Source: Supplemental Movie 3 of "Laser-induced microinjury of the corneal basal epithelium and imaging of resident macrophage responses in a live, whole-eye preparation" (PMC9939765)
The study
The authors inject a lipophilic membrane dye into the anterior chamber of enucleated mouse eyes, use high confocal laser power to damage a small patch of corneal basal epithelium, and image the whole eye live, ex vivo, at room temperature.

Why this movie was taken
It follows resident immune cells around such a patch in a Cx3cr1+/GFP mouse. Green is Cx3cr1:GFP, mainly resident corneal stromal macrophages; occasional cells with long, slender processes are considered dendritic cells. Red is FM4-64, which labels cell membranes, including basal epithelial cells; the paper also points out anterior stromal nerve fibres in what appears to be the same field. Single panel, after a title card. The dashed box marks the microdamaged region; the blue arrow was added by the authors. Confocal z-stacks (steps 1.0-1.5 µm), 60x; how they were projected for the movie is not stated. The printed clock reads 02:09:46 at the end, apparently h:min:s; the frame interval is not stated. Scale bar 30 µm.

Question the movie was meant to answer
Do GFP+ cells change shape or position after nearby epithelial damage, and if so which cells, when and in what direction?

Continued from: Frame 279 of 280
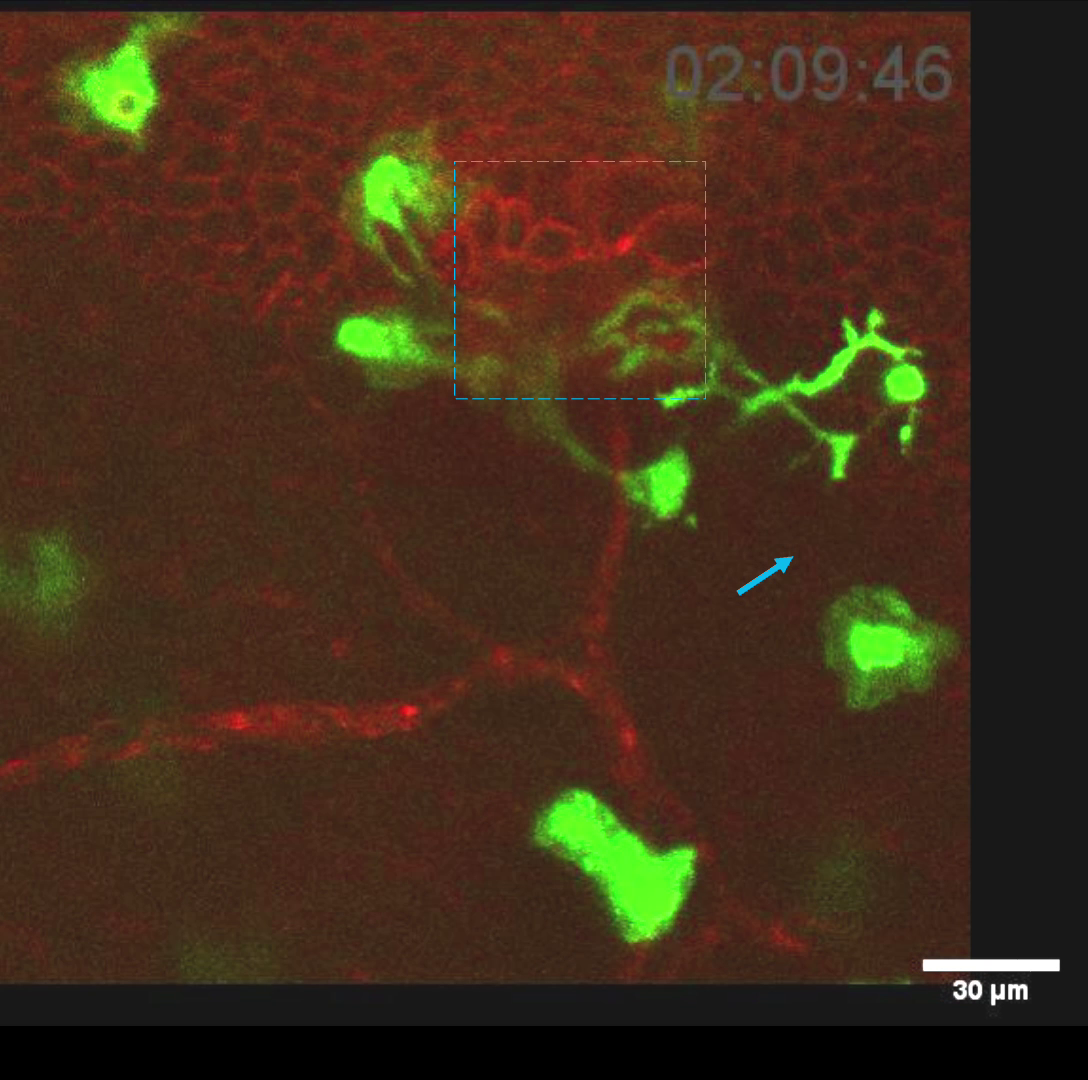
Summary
Resident Cx3cr1:GFP+ cells in the corneal stroma survey locally and can extend toward damaged basal epithelium. When tissue appears at clock zero, FM4-64 outlines are already disrupted in the patch, so injury probably preceded imaging. By 8 minutes the nearest macrophages are polarizing, and the right-hand one advances at about 1-1.5 µm/min. By about 26 minutes, processes enter the patch from three sides. Extension of the right-hand macrophage then slows to about 0.3 µm/min and levels off by about 106 minutes, its tips some 24 µm inside; the cells hold and remodel their processes until 02:09:46. A dendritic cell overlapping this macrophage keeps its arch and grows a shorter branch along the lower patch edge. The probable mechanism is actin-driven protrusion along a short-range signal such as ATP, but neither was visualized. Farther cells change shape without lasting direction. The arrowed cell's projection emerges by about 15:35, peaks near 20:47 and is gone by about 31-34 minutes. Cells repeatedly dim and return with nerve segments, indicating focus changes. Neither epithelial repair nor resolution of the response is shown.

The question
Largely answered for shape, partly for position. The right-hand, lower and left-hand macrophages direct processes toward and into the patch, beginning by 8 minutes (frames 144-147), converging by 26 minutes (frame 183) and persisting to the end (frames 238-279). The dendritic cell's branch tip is clearest from about 66 minutes and gains roughly 5 µm between 74 and 130 minutes (frames 235-279). Bodies of the lower and left-hand cells show no clear migration; the right-hand macrophage's visible GFP largely shifts into the patch behind its leading tips, so its body position is uncertain. The arrowed cell and other distant cells, roughly 60-100 µm away, show only transient or undirected changes. Direction and timing are clearest for the right-hand macrophage, less so for the left-hand cells, whose boundaries overlap. Damage is the likely cause: macrophages in a companion undamaged cornea ruffled without common direction for 56 minutes. Few cells respond, depth is unresolved, and there is no baseline for these same cells.

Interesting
1. What looks like one right-hand cell is two. A companion recording of this field separates a dendritic cell, slender from clock zero, from a macrophage that changes from a broad sheet to loops inside the patch and a thin tail. The macrophage advances nearly 40 µm; the dendritic cell adds a branch of about 10 µm. Two cells: confident; dendritic identity: moderate, as it rests on shape. Test with CD64, MHC II and CD11c staining afterwards.

2. Distance alone may not decide who responds. Here only cells near the patch extend, but at another injury a low-MHC II cell centred about 30 µm away did not respond while an MHC II+ cell did. Observation: moderate; cause: low. Test with many injuries, MHC II staining and measured depth.

3. Damaged basal cells develop rounded FM4-64 outlines, about 1.2 times as bright as flanking cells at 8 minutes, 1.4 at 26 and 1.7 at 82-90, still about 1.6 at the end. Swelling or extra dye entry is likely, and perhaps a lasting signal source. Macrophage processes occupy mainly the lower half of the patch, below the brightest outlines, so contact is unproven. Persistence: confident; cause: low. Test with a dead-cell dye, an extracellular ATP sensor, and apyrase or P2Y12 blockade.

